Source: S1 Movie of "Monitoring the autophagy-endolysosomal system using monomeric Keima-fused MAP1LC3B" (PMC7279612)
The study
The authors made transgenic mice expressing mKeima-LC3B, the autophagy protein LC3B fused to a pH-sensitive fluorescent protein, and tested it as a reporter of the autophagy-endolysosomal system in mice and in cultured mouse embryonic fibroblasts (MEFs).

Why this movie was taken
Other movies swap nutrient-rich medium (DMEM) and starvation medium (EBSS); this one is the control for the medium change itself. Living mKeima-LC3B MEFs were kept in DMEM for 60 min, then given fresh DMEM. Single merged panel, confocal, Z-stack of 2, 37°C: green is mKeima excited at 458 nm (neutral pH), red is mKeima excited at 561 nm (acidic pH); overlap looks yellow. The caption says one image every 5 s; the printed clock runs from 0 to 05:05.665, read as min:s. The caption mentions repeated changes, but the moment and number of exchanges are not marked in the two frames seen. Scale bar 20 µm.

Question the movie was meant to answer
Does replacing the medium with fresh medium of the same kind affect the green and red mKeima-LC3B signals, or not?

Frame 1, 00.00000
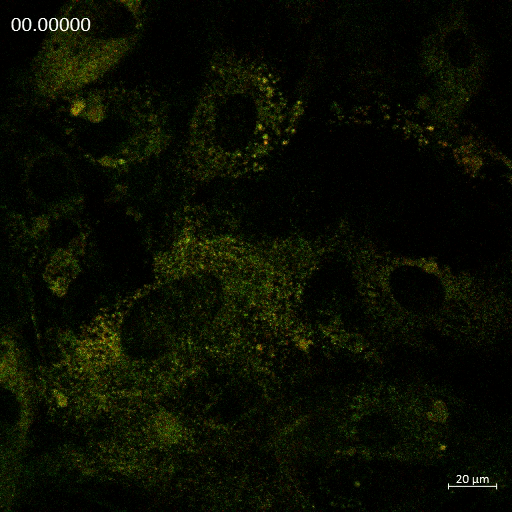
These mouse embryonic fibroblasts carry LC3B fused to mKeima, so the reporter shows both where LC3B is and how acidic its surroundings are. From other work, LC3B is soluble until it is joined to lipid on forming autophagosomes; these fuse with endosomes and lysosomes, where V-ATPase pumps lower the pH. mKeima resists lysosomal proteases, so it keeps reporting after delivery, with excitation shifting from 458 nm (neutral) toward 561 nm (acidic). Amino acids and growth factors in DMEM normally keep mTORC1 active and hold autophagy at a basal rate. Swapping DMEM for DMEM should leave that nutrient signal largely alone, testing whether the exchange itself, through flow, temperature or a small pH shift, disturbs the reporter.

After an hour in DMEM, the cells look to be in a mixed, basal state. Fine-grained reporter fills the cytoplasm and is weaker in the nuclei, while one cell has many bright puncta beside its nucleus and others hold few or larger clusters. Most structures give both signals, with some puncta and clusters leaning acidic, probably because neutral and acidic compartments lie closer than the microscope resolves or have intermediate pH. One frame cannot show flux, and the weak signal makes single specks unreliable.

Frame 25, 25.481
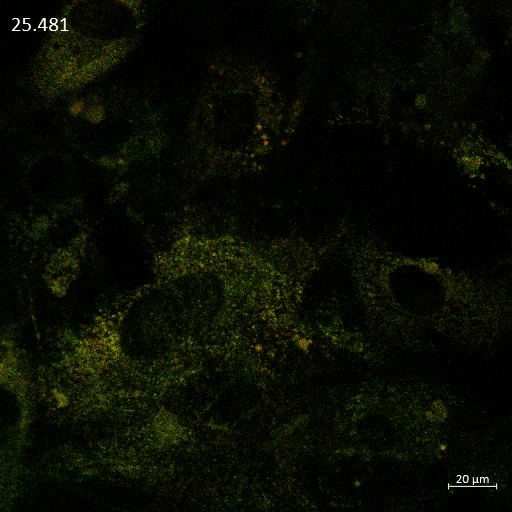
For about 20 s the fibroblasts hold their basal state: puncta stay beside the same nuclei and both mKeima signals stay within a few per cent, so neither delivery to lysosomes nor a pH shift is visible. Then, within one 5 s step, part of the field changes. The puncta-rich cell and the neighbour's paired clusters lose 35–40% of both signals, the neutral one slightly more, and the bright cell about 15%. At the far edge of the cell-free gap, a cluster gains about half again in neutral signal and looks grainier, while the cell above it loses its clear nuclear outline. The large central cell and those below barely change.

The affected cells lie in one band across the field. A confocal image is built line by line, so a brief disturbance during part of one scan probably explains this better than cells responding differently to nutrients. It probably marks medium handling: the companion EBSS-to-EBSS control shows similar sudden dips about 10 s later in its recording, and the DMEM recording without an exchange shows none. A brief local pH disturbance remains possible.

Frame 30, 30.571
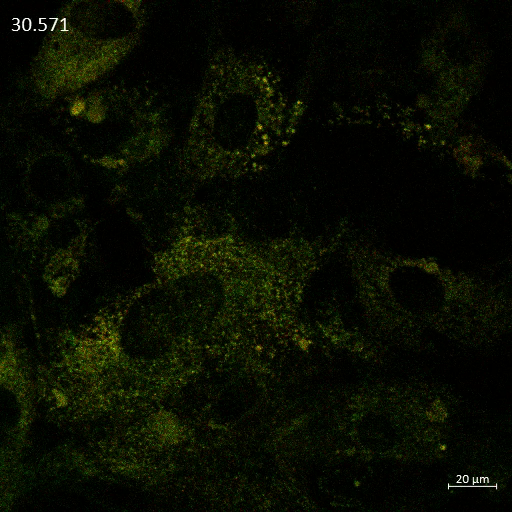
The fibroblasts return close to the pattern they had before the disturbance within one 5 s step. The puncta-rich cell recovers its fine-grained cytoplasmic reporter, and its puncta give mixed signal again in nearly the same places beside the nucleus. The neighbour's paired clusters brighten, and puncta reappear along the edge of the cell-free gap. The cluster at its far end loses the neutral signal it had gained.

The recovery is not quite complete: neutral signal is back to about its first level, but acidic signal is some 5–10% low in nearly every cell, including the central cell and those below that had not dimmed. This small shared neutral lean could be a brief rise in pH while the medium is handled, or an optical offset between the two excitations. It is slight beside the companion DMEM-to-EBSS recording, where the acidic-to-neutral ratio rises about 40% across the cells within roughly 20 s. The reappearance of the same structures still favours brief displacement for the dimming; autophagosome-lysosome fusion would not undo itself in seconds.

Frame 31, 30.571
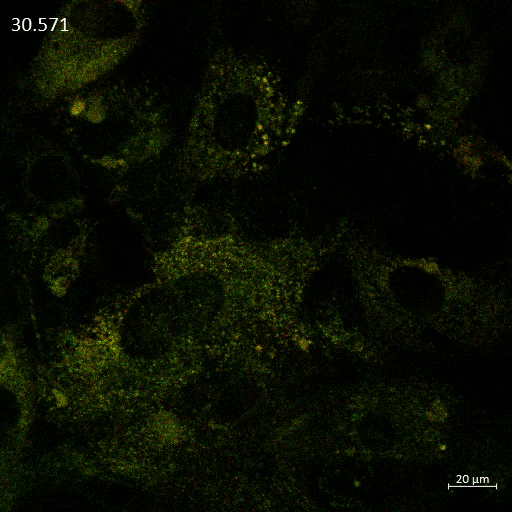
The fibroblasts give no new information here: the clock has not advanced, and even the fine speckle of the reporter in the large central cell is the same, so this is the same moment shown again rather than a second measurement. The match therefore cannot count as evidence that neutral and acidic mKeima-LC3B have stayed steady after the disturbance. The state is still the one already described, with mixed-signal puncta beside the nucleus of the puncta-rich cell and fine-grained reporter through the central cell's cytoplasm. Whether the recovery lasts, and whether LC3B delivery or compartment pH drifts more slowly after fresh DMEM, has to be judged from later time points.

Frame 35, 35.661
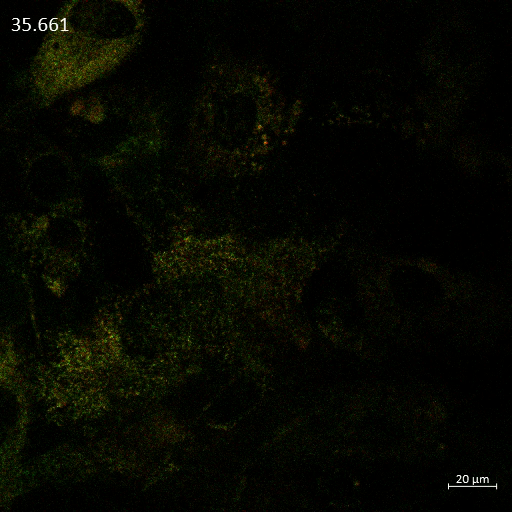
The fibroblasts are disturbed again, more widely than before: within one 5 s step the central cell falls to about 60% of both mKeima-LC3B signals, the puncta-rich cell to 50–60%, and the cells beyond and below the central one to about a third to a half. The cells had therefore not settled.

Acid delivery should raise the 561 nm signal as the 458 nm signal falls. Here both fall, the neutral one slightly more, so the ratio leans acidic by roughly 10%. The bright cell keeps its neutral signal and gains a few per cent of acidic signal, while the central cell's far lobe turns coarser-grained. Nuclei fill in relative to their cytoplasm, as expected if the section is partly out of focus, and structures keep their lateral positions. The cells or the focus probably moved mainly in depth, with a tilt that spares one side. The companion EBSS-to-EBSS control shows the same kind of dip at a similar time, so this is probably the medium exchange. A small shared acid shift cannot be excluded, because the bright cell leans the same way without dimming; LC3B loss or new autophagic flux is unlikely this fast.

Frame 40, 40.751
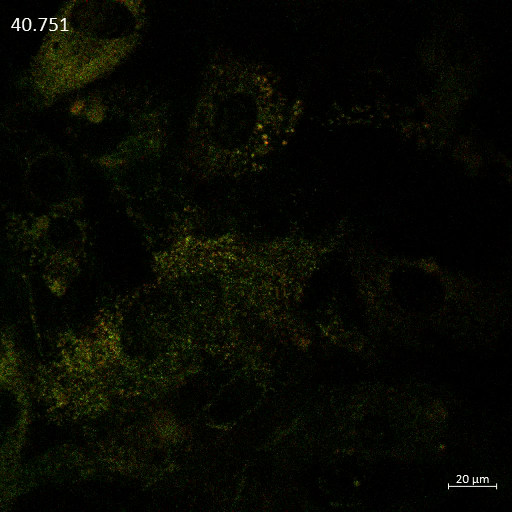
The fibroblasts begin to come back after the second disturbance, with no sign of a change in autophagy. Both mKeima signals rise together in the dimmed cells: the central cell goes from about 60% to about 70–75% of its starting level, and the puncta-rich cell and the cells beyond and below by a similar step. The puncta-rich cell shows a sharper nuclear edge and crisper puncta in the same places, still mixed to acid-leaning. Nuclei also stand out better in the cell on the far side of the central cell and, as a faint rim, in the cell below it. The neighbour's paired clusters brighten modestly.

The central cell is still grainy and the bright cell stays bright, so the original pattern has not returned in one step as it did before. Clearer nuclear edges in separate cells fit the optical section moving back to its earlier depth, probably as the cells or the focus settle. The small acid lean that came with the dip stays about the same. Because the same puncta persist, their earlier dimming was not LC3B loss.

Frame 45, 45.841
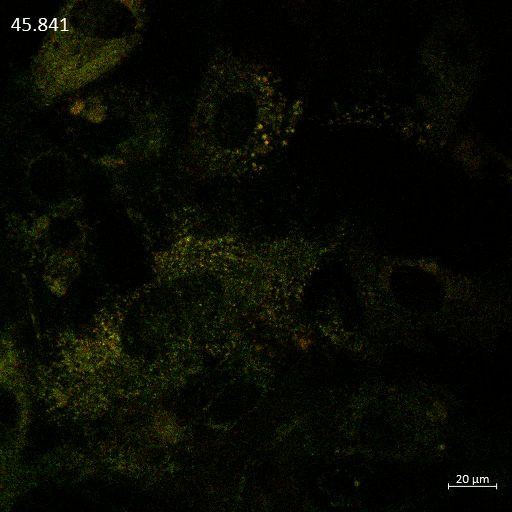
The fibroblasts keep recovering steadily from the second disturbance, with both mKeima signals rising together. The central cell reaches about 80% of its starting signal and its nucleus stands out better; the cells beyond it and below, which had fallen furthest, reach about 60–70%. The puncta-rich cell keeps the same mixed to acid-leaning puncta beside its nucleus, now brighter, and the row along the cell-free gap is clearer. The bright cell, which never lost its neutral signal, stays steady, and its small dark vacuole remains in place.

A rise of both signals in every dimmed cell, strongest where the loss was strongest, fits a return toward the earlier focal depth. Lysosomal delivery should raise the acidic signal at the expense of the neutral one. The acidic-to-neutral ratio stays roughly 8% above its starting level and does not grow, so there is no progressive acidification or LC3B loss over these seconds, though a small transient pH component cannot be ruled out.

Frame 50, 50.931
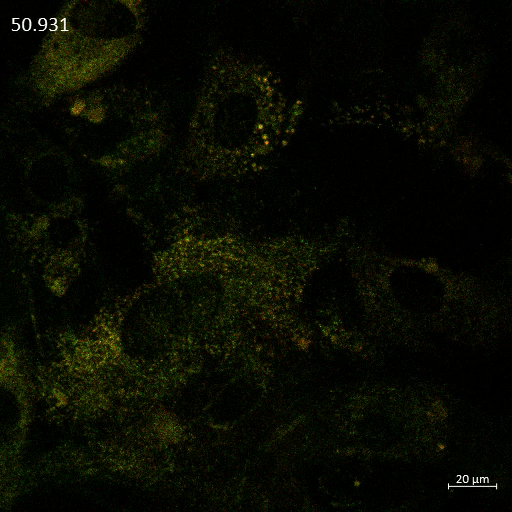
The fibroblasts continue their recovery, with the same LC3B compartments in the same places. The central cell reaches about 84% of its starting neutral signal and 90% of its acidic signal, and its nuclear edge is nearly as clear as before the dip; the cell beyond it gains about 10 percentage points. In the puncta-rich cell, the puncta look crisper and give mixed to acid-leaning signal beside the nucleus. These are probably late endosomes or autolysosomes. In other cells, such vesicles can travel 2–6 µm in 5–10 s, though many stay put (PMC8732932), and contacts with the endoplasmic reticulum help hold some near the nucleus (PMC8316374); no long-distance movement is evident here between these 5 s samples.

The bright cell does not dim; it keeps its slight acid lean. Both signals are still rising almost everywhere, so the dip looks like a shared, reversible disturbance of the view rather than altered autophagy. The acidic signal recovers a little ahead of the neutral one, which could be a small lingering pH effect or a difference in focus between the excitations.

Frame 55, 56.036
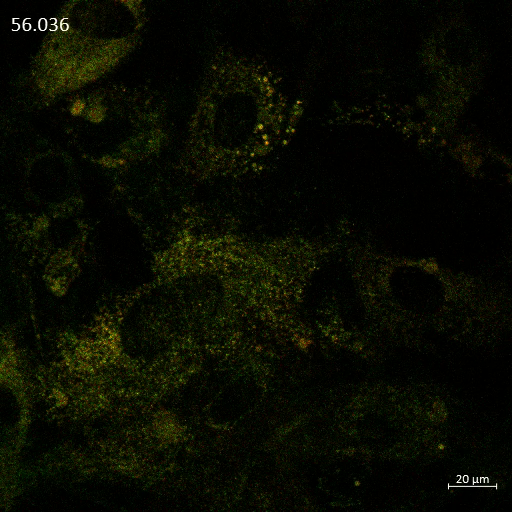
The fibroblasts are still recovering, more slowly: the central cell's neutral signal rises from about 84% to 88% of its starting level, and the cells beyond and below it from about 70% to about 75–80%. In the puncta-rich cell, the same mixed to acid-leaning puncta remain beside the nucleus and brighten slightly. A punctum at the far end of the row along the cell-free gap also stands out more, in step with this recovery.

The bright cell stays steady. Its diffuse reporter is probably mostly soluble LC3B, so it is a useful guide to cytosolic pH: its acidic-to-neutral ratio is about 8% above its starting level, a lean shared by most cells. That could be a small, brief pH effect of the exchange, but it is far below the roughly 40% rise in ratio across the cells when DMEM was swapped for EBSS in the companion recording. It is not increasing, so it does not look like LC3B accumulating in lysosomes.

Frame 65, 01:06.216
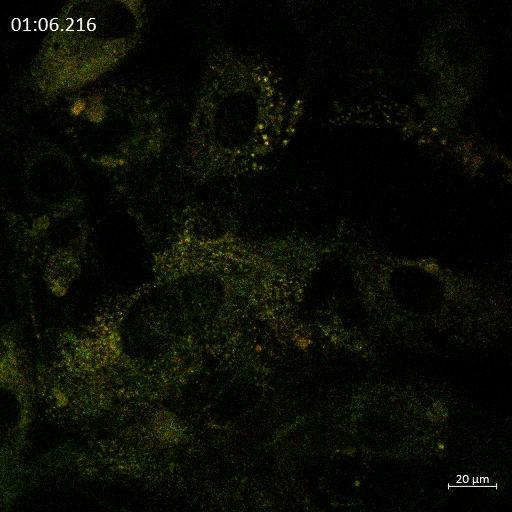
The fibroblasts have nearly completed their recovery after two more 5 s steps. The central cell holds about 93% of its starting neutral signal and almost all of its acidic signal, with its nuclear outline clear again; the cells beyond and below it are at about 82–90% and still rising. The puncta-rich cell keeps the same mixed to acid-leaning puncta beside its nucleus, and the row along the cell-free gap is distinct again.

The two acid-leaning spots beside the central cell also brighten, but the larger only returns to near the level it had before the dip. That is a compartment coming back into the section, not new delivery: fusion with lysosomes should raise acidic signal beyond its starting level. The acidic-to-neutral ratio is still several per cent above the start in most cells and is not growing. The whole return has taken about 30 s and restored the same structures, as expected after a change in focal depth during medium exchange. Slower responses remain untested.

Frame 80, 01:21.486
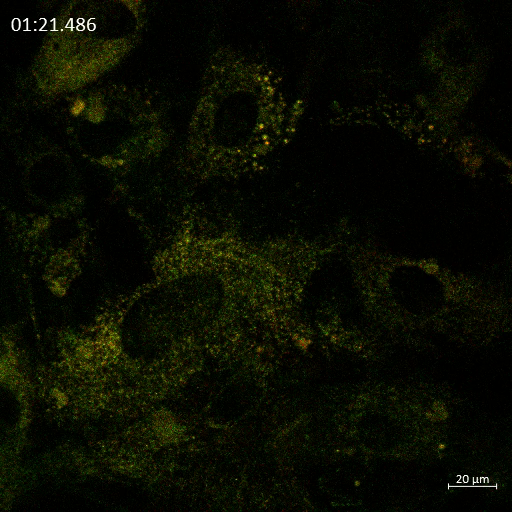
The fibroblasts hold their basal pattern through three more 5 s steps, while the last of the recovery continues. The cells that fell furthest gain another 5–6 percentage points of both mKeima signals, and the central cell stays near its starting level. The puncta-rich cell keeps its mixed to acid-leaning puncta beside the nucleus, and a few along its lower edge separate more clearly, which could be short organelle movements or slight settling in depth. The brighter puncta in the row along the cell-free gap also persist.

The two acid-leaning spots beside the central cell hold about steady, so neither shows the sustained acidic gain expected from new lysosomal delivery. The nuclear rim of the cell below and the small vacuole in the bright cell are both in place. The slight acid lean that followed the dip is shrinking a little across the cells, which fits a transient effect of the exchange. There is still no sign of progressive acidification, but slower flux remains untested.

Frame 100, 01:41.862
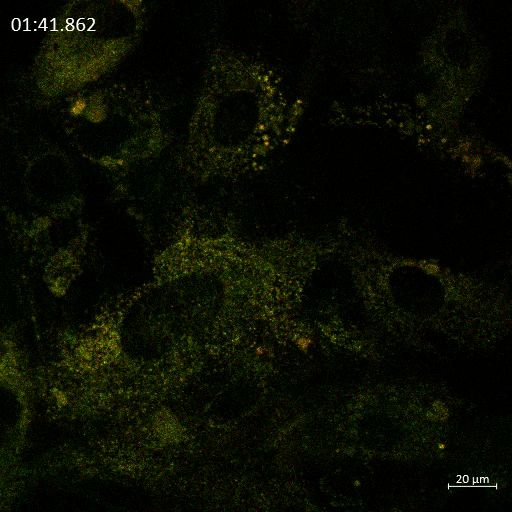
The fibroblasts stay in their basal state through four more 5 s steps. The recovery now levels off: neutral mKeima-LC3B is within about 10% and acidic signal within a few per cent of the starting level in most cells, and the cell beyond the central one regains most of its outer cytoplasmic signal with its nuclear edge sharp. The puncta-rich cell keeps its mixed to acid-leaning puncta beside the nucleus, with only slight local rearrangement, and the row along the cell-free gap persists.

The smaller acid-leaning spot beside the central cell regains about nine-tenths of its first brightness, still no more than it had before the dip. A compartment returning to the section explains this better than new LC3B delivery. The acidic-to-neutral ratio has fallen back to only about 3% above its level before the disturbance. The dips therefore leave no visible progressive acidification about a minute later, although autophagic flux over many minutes remains untested.

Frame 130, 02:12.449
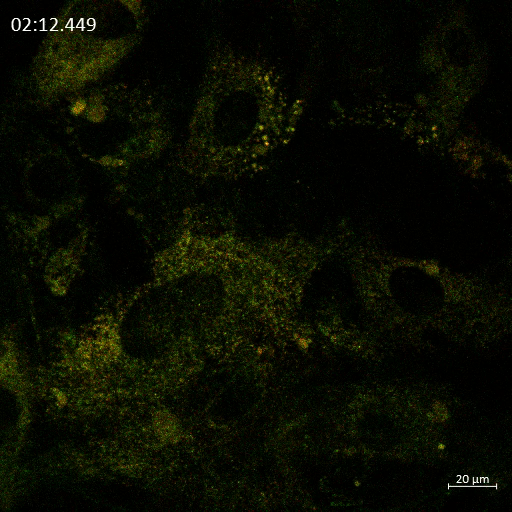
The fibroblasts keep their basal distribution of LC3B through six more 5 s steps, and neither signal shows a lasting shift shared between cells. The puncta-rich cell retains its mixed to acid-leaning puncta beside the nucleus. The clearest event is at the far end of the row along the cell-free gap: one mixed to acid-leaning punctum moves steadily about 4 µm over 30 s and ends about 3 µm from the brightest punctum of the row, which stays nearly in place.

That is directed movement of a single vesicle at about 0.1 µm/s, probably an endosome or autolysosome carried by motors along microtubules, although slow shift of the thin cell edge may add to it. It is traffic of an existing compartment, not evidence of new lysosomal delivery. The acid-leaning spots beside the central cell change little and do not accumulate acidic signal. Steady compartments with a near-constant balance fit basal autophagy continuing, with V-ATPase probably maintaining lysosomal acidity. Balanced turnover would look much the same, so this does not measure flux.

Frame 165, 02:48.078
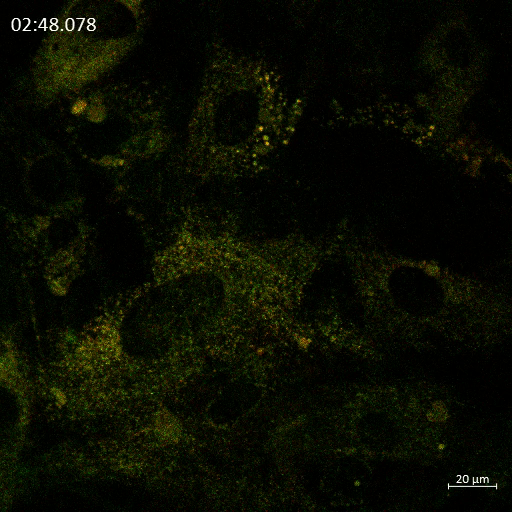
The fibroblasts keep LC3B in a steady basal distribution through seven more 5 s steps, now more than two minutes after the second abrupt dimming, with no sustained shift toward acidic or neutral mKeima shared between cells. The brightest puncta in the puncta-rich cell stay beside the nucleus and remain mixed to acid-leaning, and its fine reporter holds about the same level. The acid-leaning spots beside the central cell persist without growing.

At the far end of the row along the cell-free gap, the travelling punctum moves another 2–3 µm and slows, settling beside the brightest punctum but still separate from it. This probably reflects continued short-range transport, and it shows that vesicle traffic goes on after the dips. The nuclear outline of the cell below the central one and the small vacuole in the bright cell are unchanged. The companion starvation swap shifts the ratio across the cells in seconds and holds it, so a lasting pH disturbance of that kind is absent here.

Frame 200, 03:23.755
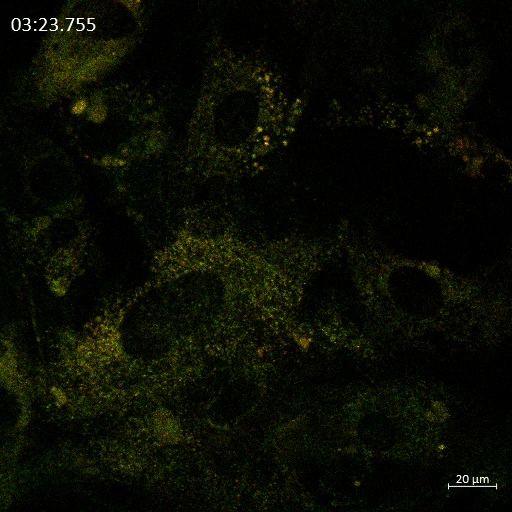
The fibroblasts keep their basal LC3B pattern through another seven 5 s steps, now almost three minutes after the second abrupt dimming, and no acidic or neutral shift spreads across the cells. In the puncta-rich cell, the brightest mixed to acid-leaning puncta stay beside the nucleus, and four to six remain distinguishable along its lower edge from step to step, so any that seem to drop out are within the flicker of the weak signal.

At the far end of the row along the cell-free gap, the punctum that arrived earlier stays beside the brightest one, about 2–3 µm away, without merging. The smaller acid-leaning spot beside the central cell brightens and then weakens again, while the larger one holds. Signal in the central and bright cells is level. There is still no sign of a burst of lysosomal delivery, though balanced basal turnover would be invisible here.

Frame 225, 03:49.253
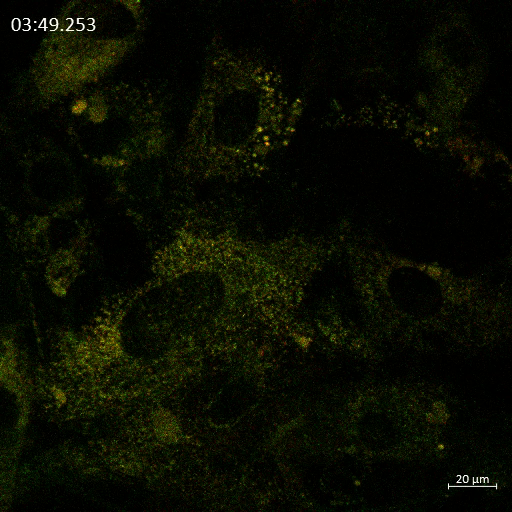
The fibroblasts keep their basal LC3B distribution through five more 5 s steps, with no burst of delivery to acidic compartments. In the puncta-rich cell, the brightest puncta stay beside the nucleus and those along the lower edge remain. The smaller acid-leaning spot beside the central cell now fades in both signals, well below the brightness it had at the start. Acidic signal is lost along with neutral signal, so it is not turning neutral; the compartment is probably moving out of the section.

The cells beyond and below the central one lose about 5–10 percentage points of both signals, and the patch at the far end of the gap about 10, while the bright and central cells stay level. This has the same spatial pattern as the earlier dip, on a much smaller scale, and fits slight tilt or depth drift. The acid lean of the central cell's lobe varies by only a few per cent, within its usual flicker, so no pH shift is implied there. Slow flux remains unmeasured.

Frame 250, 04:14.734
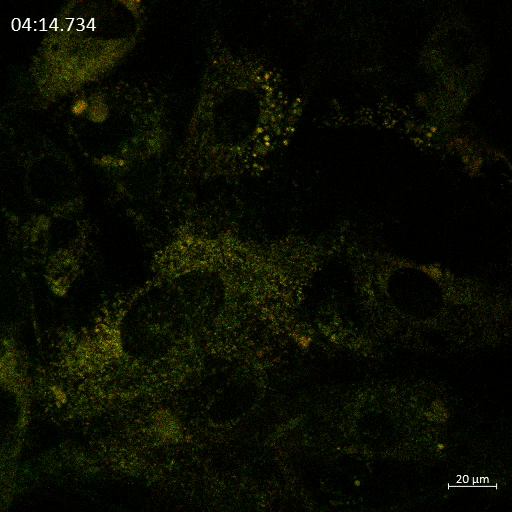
The fibroblasts keep LC3B in the same basal compartments through five more 5 s steps, with no sustained acidic or neutral shift shared between cells. In the puncta-rich cell, the brightest mixed to acid-leaning puncta stay beside the nucleus, and the row along the cell-free gap persists.

The cells beyond and to the far side of the central one continue to dim, now to about 86–87% of their starting neutral signal, and the acid-leaning patch at the far end of the gap dims by a similar step without turning neutral. The smaller acid-leaning spot fades further, to little more than half its first brightness. The bright cell stays level throughout. Losses of both signals together, confined to the side that dimmed most before, fit material leaving the section better than loss of acidity, LC3B consumption or bleaching, which should also affect the bright cell.

The nuclear outline of the cell below the central one and the bright cell's small vacuole stay in place. Slow flux remains untested.

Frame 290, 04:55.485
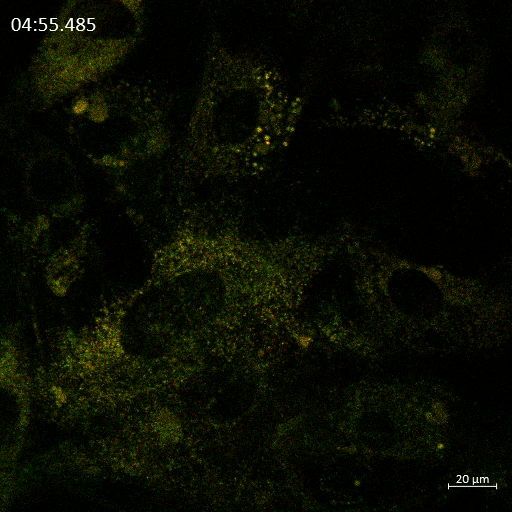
The fibroblasts keep their basal LC3B distribution through eight more 5 s steps, now more than four minutes after the second abrupt dimming, with no burst of acidic delivery. In the puncta-rich cell, the brightest puncta stay beside the nucleus in nearly the same places and remain mixed to acid-leaning, while the fine reporter on its lower side thins slightly in both signals. The mild dimming of the far cells reaches its lowest point about 10 s into the interval and then partly reverses, as expected for drift in depth.

The cell beyond the central one is moving: the cluster of reporter on the gap side of its nucleus shifts more than 1 µm in this interval and now lies nearly 4 µm from where it began, and that edge of the cell has retracted by 1–2 µm. The bright cell stays fixed, so this is not drift of the whole field but probably slow fibroblast motility. In the gap row, the two bright puncta at the far end draw slightly closer.

This supports fresh DMEM causing no lasting shift. Steady compartments could still hide balanced turnover, and slower flux remains untested.

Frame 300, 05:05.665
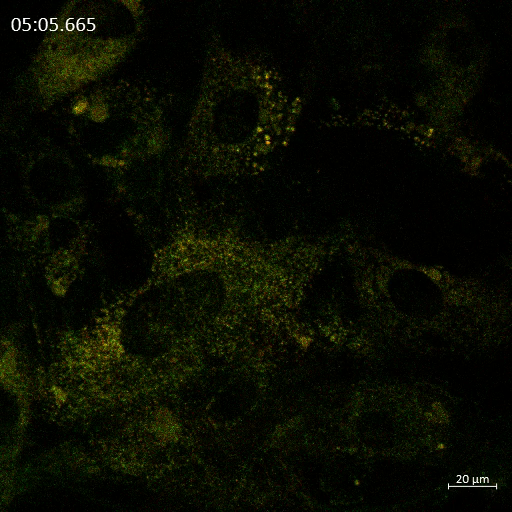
The fibroblasts end the movie, more than four and a half minutes after the second abrupt dimming, in the same basal state. In the puncta-rich cell, the brightest mixed to acid-leaning puncta remain beside the nucleus. At the far end of the row along the cell-free gap, the two bright puncta that had stayed side by side close up until they can no longer be separated. They could be docking or fusing, but one optical section cannot tell this from one passing over the other. The larger acid-leaning spot beside the central cell dims a little, within its usual flicker and opposite to continuing delivery.

Overall, the abrupt changes came and went too fast for autophagosome turnover and left no progressive acidification. They probably mark the medium exchange, since matching dips occur in the companion EBSS-to-EBSS control and none in DMEM without an exchange. The acidic-to-neutral ratio ends only about 4% above its starting level, similar to the slow drift in that unexchanged recording. The short recording leaves slow flux untested.

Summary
LC3B joins autophagosome membranes, and these fuse with endosomes and lysosomes, where V-ATPase lowers the pH; mKeima excitation then shifts from 458 nm toward 561 nm. In DMEM, mTORC1 should keep autophagy basal. At 0 s the fibroblasts look mixed: some hold mostly diffuse reporter, and one has many mixed to acid-leaning puncta beside its nucleus. At 25.481 s a band of cells dimmed abruptly, and at 30.571 s they were back, with acidic signal some 7% low in nearly every cell. At 35.661 s a wider disturbance cut both signals to about 60–65% of their field average, with a roughly 10% acid lean. Both signals then rose together for about 30 s: by 01:06.216 the central cell had its nuclear outline and over 90% of its signal back. From then to 05:05.665 the same LC3B structures largely persisted. One punctum in the gap row moved about 6 µm in about a minute, one small acid-leaning spot faded, and the cell beyond the central one slowly shifted. Displacement in depth during medium exchange explains the fast dips better than autophagosome turnover.

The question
Replacing DMEM with DMEM disturbs both signals briefly but has no lasting effect over these minutes. Both signals dip at 25.481 s and 35.661 s and recover by about 01:06.216. The acidic-to-neutral ratio falls about 7% at 30.571 s, sits about 10% high at 35.661–40.751 s, and from 01:41.862 stays within 3–6% of its start, a drift like that in the companion DMEM recording without an exchange. In the companion DMEM–EBSS swaps, by contrast, the same ratio rises about 40% across the cells within roughly 20 s and falls below its start after the return to DMEM, so a nutrient-type shift would have been seen. The exchange is not labelled, but matching dips in the EBSS-to-EBSS control, and none without an exchange, make these dips its probable mark. A small, brief pH change cannot be excluded, because the bright cell leaned acidic without dimming, and the recording is too short to test slow flux.

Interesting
First, neighbouring fibroblasts differ: the brightest is mostly diffuse, while a dimmer one is rich in puncta. This could reflect expression level or different basal autophagy. The difference is clear; its cause is uncertain. Lipidation-defective LC3B, bafilomycin and single-cell tracking would test it.

Second, one fibroblast keeps paired clusters, the brighter about 5 µm across, that hold their size and shape and end about 1 µm from where they began. They could be enlarged autolysosomes, p62-rich LC3B aggregates or autofluorescent lipofuscin. I am confident they persist; their identity is open. Non-transgenic controls, p62 and LAMP1 labelling, and full Z-stacks would separate these.

Third, traffic goes on in the row of puncta along the cell-free gap: one punctum travels at about 0.1 µm/s to lie beside the brightest one, and by the end the two cannot be separated. In other cells, acidic LC3 vesicles are more mobile and more often peripheral than neutral ones (PMC8732932), so these may be maturing autolysosomes that meet and fuse. The movement is clear, the fusion uncertain. LAMP1 labelling, faster imaging and microtubule disruption would test it.

